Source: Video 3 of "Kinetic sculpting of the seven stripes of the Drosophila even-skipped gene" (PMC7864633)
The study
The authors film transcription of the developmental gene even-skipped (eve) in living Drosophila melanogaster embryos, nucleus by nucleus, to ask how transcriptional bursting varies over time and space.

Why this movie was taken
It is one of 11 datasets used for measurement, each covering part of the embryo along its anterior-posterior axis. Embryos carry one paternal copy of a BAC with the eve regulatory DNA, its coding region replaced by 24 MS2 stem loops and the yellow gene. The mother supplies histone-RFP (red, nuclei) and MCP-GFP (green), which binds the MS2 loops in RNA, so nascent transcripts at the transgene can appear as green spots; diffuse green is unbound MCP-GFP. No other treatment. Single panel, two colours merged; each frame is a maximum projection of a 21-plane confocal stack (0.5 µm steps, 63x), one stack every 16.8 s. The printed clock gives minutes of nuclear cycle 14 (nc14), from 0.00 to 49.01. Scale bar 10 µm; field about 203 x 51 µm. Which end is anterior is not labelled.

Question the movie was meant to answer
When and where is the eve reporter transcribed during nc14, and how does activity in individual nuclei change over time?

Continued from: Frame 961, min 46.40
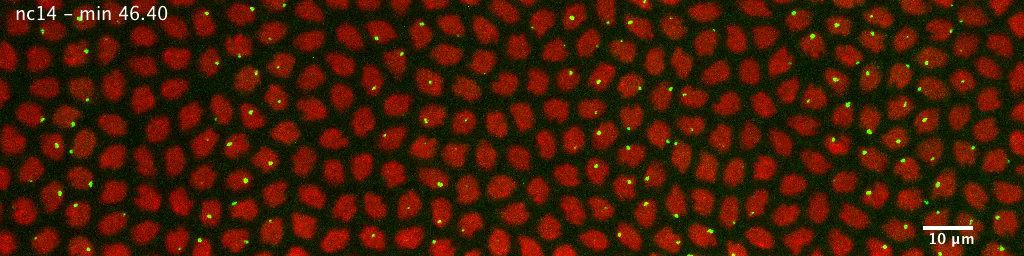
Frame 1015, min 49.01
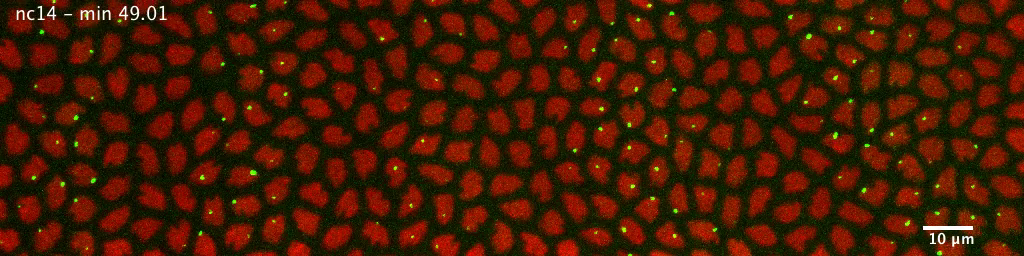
By the end of the recording, all five eve stripes are still transcribing, but two are losing active promoters. The stripe nearest the early-dividing end drops from about 36 active loci to 30, mostly on its outer flank, where about eight loci fade below detection between 46.40 and 49.01 min. Several nuclei there also look dimmer and hazier, so movement in depth could add to the loss. The central stripe thins from about 16 loci to 13, and its spots dim by about a fifth. The two stripes beside it hold their numbers, so a general loss of MCP-GFP signal is unlikely; local repression or fading activator input probably lowers firing.

Promoters in the early-end stripe remain unsynchronised. In the close-up, one locus weakens by 47.27 min and stays dim, while the gene in an adjacent nucleus nearly vanishes at 47.27, then recovers and is strong by 48.43, consistent with renewed initiation. Another rises from faint to bright from 47.27 and persists, and a nearby one fades by 49.01. Three loci stay bright throughout, probably through repeated initiation, so the stripe survives individual shutdowns.

The nuclei become still more angular and notched, continuing the late-cellularization change. No furrow or clear tissue flow is visible, so gastrulation has not evidently begun here.

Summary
The syncytial embryo finishes mitosis 13 as an uneven wave (0.00–2.3 min). Its nuclei swell, recoil through shared cytoplasm and spread apart, and the eve transgene restarts. One brief, weak MS2 spot appears at 3.77–4.06 min; the first lasting ones appear at 4.35. Each spot reports polymerases carrying nascent RNA, so it brightens when initiation outpaces release and fades when initiation stops.

Scattered firing becomes a broad central domain, reaching roughly 90 active nuclei across the field at 15.66 min. Its core then quiets while its flanks fire, leaving four bands by 23.78 min. A fifth appears in the central gap at 26.39–27.84 min and fills by 34.51. From about 24–28 min to the end, the stripes move 12–17 µm, two to three nuclear rows, toward the late-dividing end, while nuclei end within about 2 µm of where they were; different nuclei transcribe. The central stripe peaks at about 25 active loci near 37 min and thins to about 13 by 49.01, and the early-end stripe starts losing its outer flank. Gap-protein repression and local activators probably set each promoter's chance of firing, so stripes persist although neighbouring genes pulse out of step. Late nuclei become angular and notched, probably as cellularization nears completion.

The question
The movie answers this well within its field: onset at 3.8–6.96 min, a broad domain at 15.66, break-up at 20.30, four bands at 23.78, five at 27.84–34.51, and five still active at 49.01. Individual nuclei do not simply switch on and stay on: one fires at 12.18 min and is dark by 15.66; another disappears by 22.04 and returns from 22.62; a third nearly vanishes at 47.27 and is strong by 48.43.

The movie alone cannot give stripe numbers, because its axis is unlabelled. The study's animation of this dataset (Video 14) and its pooled map along embryo length (Video 24) identify the bands as stripes 3–7, with the late-dividing end anterior. The stripe movement is therefore anterior, as known for eve in nc14 (PMC5633203). Burst rates and durations still need calibrated traces and a model. Gap proteins were not imaged, so the cause remains inferred.

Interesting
1. The early-dividing (posterior) end exits mitosis before the late end but gains lasting loci only from about 14.5–18 min. The pooled map shows the same lateness for stripe 7, so it is not peculiar to this embryo. Regional regulators, rather than time since mitosis, probably set onset there. Filming a uniformly expressed MS2 reporter would separate general competence from eve regulation.

2. After mitosis, nuclei in different regions move outward and back by a few micrometres at different times (3.48–11.60 min), while spacing between neighbours grows from 5.3 µm at 4.35 min to 6.2 µm by 11.60. This suggests viscoelastic recoil and relaxation of a crowded cortex. I am confident of the movement, moderately so of the mechanism. Myosin and yolk imaging, or acute actomyosin inhibition, could test it.

3. The central stripe, stripe 5, lies within the early broad domain, nearly falls silent, returns last and thins again; by 49.01 min it lies about 36 µm from its anterior neighbour and 44 µm from the posterior one. In the pooled map, stripe 5 likewise dips around 22–27 min, peaks near 39 and declines. Its early and late phases may therefore use different inputs. In other work Giant and Krüppel set its boundaries (PMC10948998), so imaging them together with this reporter would test whether their changing domains close and reopen it.

